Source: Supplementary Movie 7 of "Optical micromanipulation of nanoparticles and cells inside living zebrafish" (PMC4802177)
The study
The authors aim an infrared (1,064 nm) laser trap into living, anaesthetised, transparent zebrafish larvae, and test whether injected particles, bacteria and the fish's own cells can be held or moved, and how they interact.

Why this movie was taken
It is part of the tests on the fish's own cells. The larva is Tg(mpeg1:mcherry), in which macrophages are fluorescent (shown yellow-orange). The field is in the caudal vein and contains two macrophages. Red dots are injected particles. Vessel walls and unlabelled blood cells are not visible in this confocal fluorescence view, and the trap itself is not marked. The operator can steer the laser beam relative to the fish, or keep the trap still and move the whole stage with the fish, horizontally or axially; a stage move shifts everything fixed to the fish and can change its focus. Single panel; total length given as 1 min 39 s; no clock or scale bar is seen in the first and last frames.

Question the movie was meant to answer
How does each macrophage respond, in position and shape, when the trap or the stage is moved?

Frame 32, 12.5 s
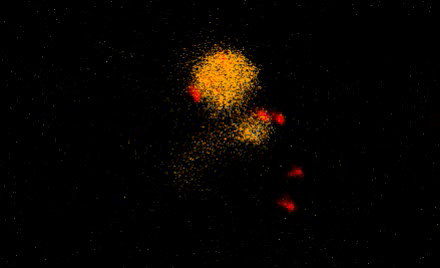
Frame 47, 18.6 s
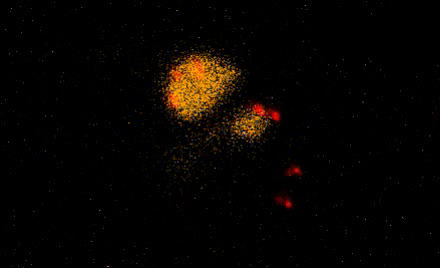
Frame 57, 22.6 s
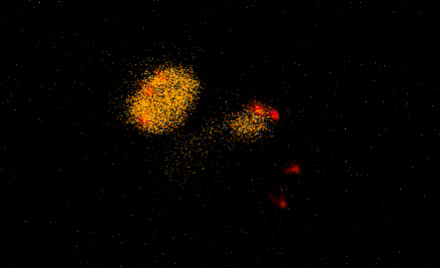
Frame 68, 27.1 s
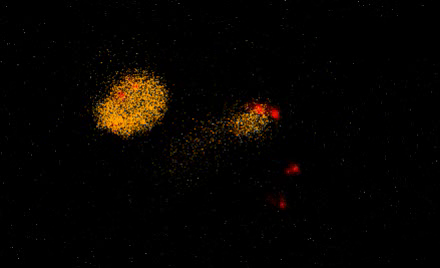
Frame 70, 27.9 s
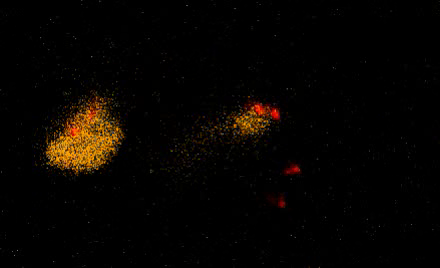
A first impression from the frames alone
Release looks like a peel: roll first, trailing corner next, then faster travel. Seen: until 14.1 s one particle sits outside the cell's lower edge. By 17.0 s it lies over the body. By 18.6 s several particle signals line the leading side and the trailing side has a blunt corner. By 22.6 s the corner is gone and the cell moves faster. Inference: the cell may roll and peel off a small adhesive patch within about 5-8 s. Established knowledge: traps usually give piconewton forces, and firmly spread macrophages would be expected to resist them, so the patch would have to be weak. A tilt, a focus change or scan shear could imitate parts of the sequence.

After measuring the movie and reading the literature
Trapped macrophage turns from round to oval
In the single release filmed, a macrophage in a zebrafish vein went from a round to an oval outline within a few seconds as a laser trap began to drag it, but the film does not show that it rolled or peeled off the vessel wall.

This is one release of one cell. The vessel wall, the trap and depth are not recorded, so a peel off the wall cannot be tested directly; the parts that can be tested mostly go against it.

A macrophage in the caudal vein of a zebrafish larva is drawn away by a steered laser trap. The first reader saw a roll, then a trailing corner, then faster travel. The file repeats frames, and the critical 9 s contain only about nine real scans.

What holds is a change of outline. Until 13.7 s the cell is nearly still and round: aspect ratio is at most 1.06 in 13 of 13 scans. It is at least 1.21 in 8 of 8 release scans and stays above 1.06 in 61 of 61 later scans, at any outline setting tried in sampled frames. Because it stays oval when nearly still, current drag and scan shear do not explain it. Cell brightness drops by 13 units in the scan when movement starts, though drops of 8 and 9 also occur at other times. Two fixed particles stay steady while a third fades, so focus also drifts slowly. I infer a tilt or height change of the cell; a real reshaping remains possible.

The rim particle does come to lie over the body, but most of its inward shift precedes departure, and it then travels with the cell. Three particle signals give no consistent in-plane rotation; the shrinking distance between two of them would fit tilt or movement inside the cell.

The corner is visible but weak. It peaks in one scan at 4.2 pixels, and 0 of 43 later moving scans equals that. Yet the eight release scans as a group do not differ from those 43 (P = 0.44), stricter outlines reduce the peak to 2.6-3.0 pixels, and the same side already protrudes before departure. The cell's step is 10.9 pixels at the corner peak, falls to 5, rises to 14 and falls to 4. Unrecorded steering could set this.

Signal bridging the trapped cell and its neighbour vanishes between 15.8 and 16.6 s. This may be a broken contact or overlapping blur; it is not in the corner's direction.

The paper reports the movement of this cell and calls such cells free in the lumen, but not its shape or release. Figure 2b appears to start about 18 s into the movie, after the round state. The supplement adds nothing on it. Three other movies show no macrophage release. Trap-assisted detachment is known in algae, and the source describes trap reorientation of a bacterium. I put the peel at about 10% and regard the event as ordinary.

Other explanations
1. Roll, then peel from a wall patch (first reader). FOR: one-scan 4.2 px corner at 18.6 s that fades. AGAINST: corner no larger overall than in later travel (P = 0.44) and not robust to threshold; its side already stands out before departure; particle shift mostly precedes departure; no lasting acceleration; no tether or residue seen. Wall not visible. About 0.1.

2. Separation from the neighbouring macrophage. FOR: bridging signal collapses between 15.8 and 16.6 s. AGAINST as cause of the corner: the neighbour lies down-right, about -60 deg, the corner points to about +20 deg and peaks 2 s later. The bridge may be overlapping blur. About 0.15 that real adhesion broke.

3. Focus drift of the whole sample. FOR: P4 fades from 165 to 90 and the neighbour's tail from 6.2 to 2.2 over 0-22.6 s. AGAINST as sole cause: gradual, whereas aspect ratio goes from 1.05 to 1.25 within three scans. About 0.1 alone; contributes.

4. True, lasting reshaping of the cell by trap or by itself. FOR: oval persists. AGAINST: nothing decisive. About 0.15.

5. Scan shear or mid-scan jumps. FOR: frame 70 is distorted by a 59 px jump, and the frame-47 corner is a single scan. AGAINST: the oval remains when nearly still. Not the cause of the oval; may cause the corner.

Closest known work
Nearest: PMC4802177 (opened, source). Same cell and movement; it also reports that a trapped bacterium reorients along the beam, "expected for elongated objects", and that a trapped erythrocyte forms a bag from flow drag. Left as new: only the round-to-oval step in this one macrophage at first displacement.
PMC7582954 (opened, passages): algae stuck to glass detach in a 1,064 nm trap and some rotate afterwards. Same kind of event; differs in organism, in vitro setting and the cells' own light response.
PMC8230032 (opened, passages): neutrophil tethers break at their anchor with a sudden, transient speed jump. No tether is seen here, and speed varies throughout.
PMC7227430 and PMC12196108 (not opened, search openings only): trapping blood cells in crowded settings; tweezers adhesion assays. Six searches gave no paper on release of a trapped macrophage in a living vessel; this is not proof of absence.

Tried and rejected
Repeated frames as independent evidence: rejected. Sideways sample movement as cause of the release: rejected, fixed particles shift a few px only. Scan shear as cause of the oval: rejected. Corner as specific to release: tested and failed as a group, P = 0.44, and threshold-dependent. Speed as cause of the rear excess later: correlation only 0.22. Rigid in-plane rotation: no consistent angle. First corner measure included red particles and gave false late corners; replaced by a green-only outline. One script failed and was rerun. Erythrocyte movie: different optics and flow, shows a trailing bag, cannot test a macrophage. Not possible: wall contact, trap position, 3D rotation.

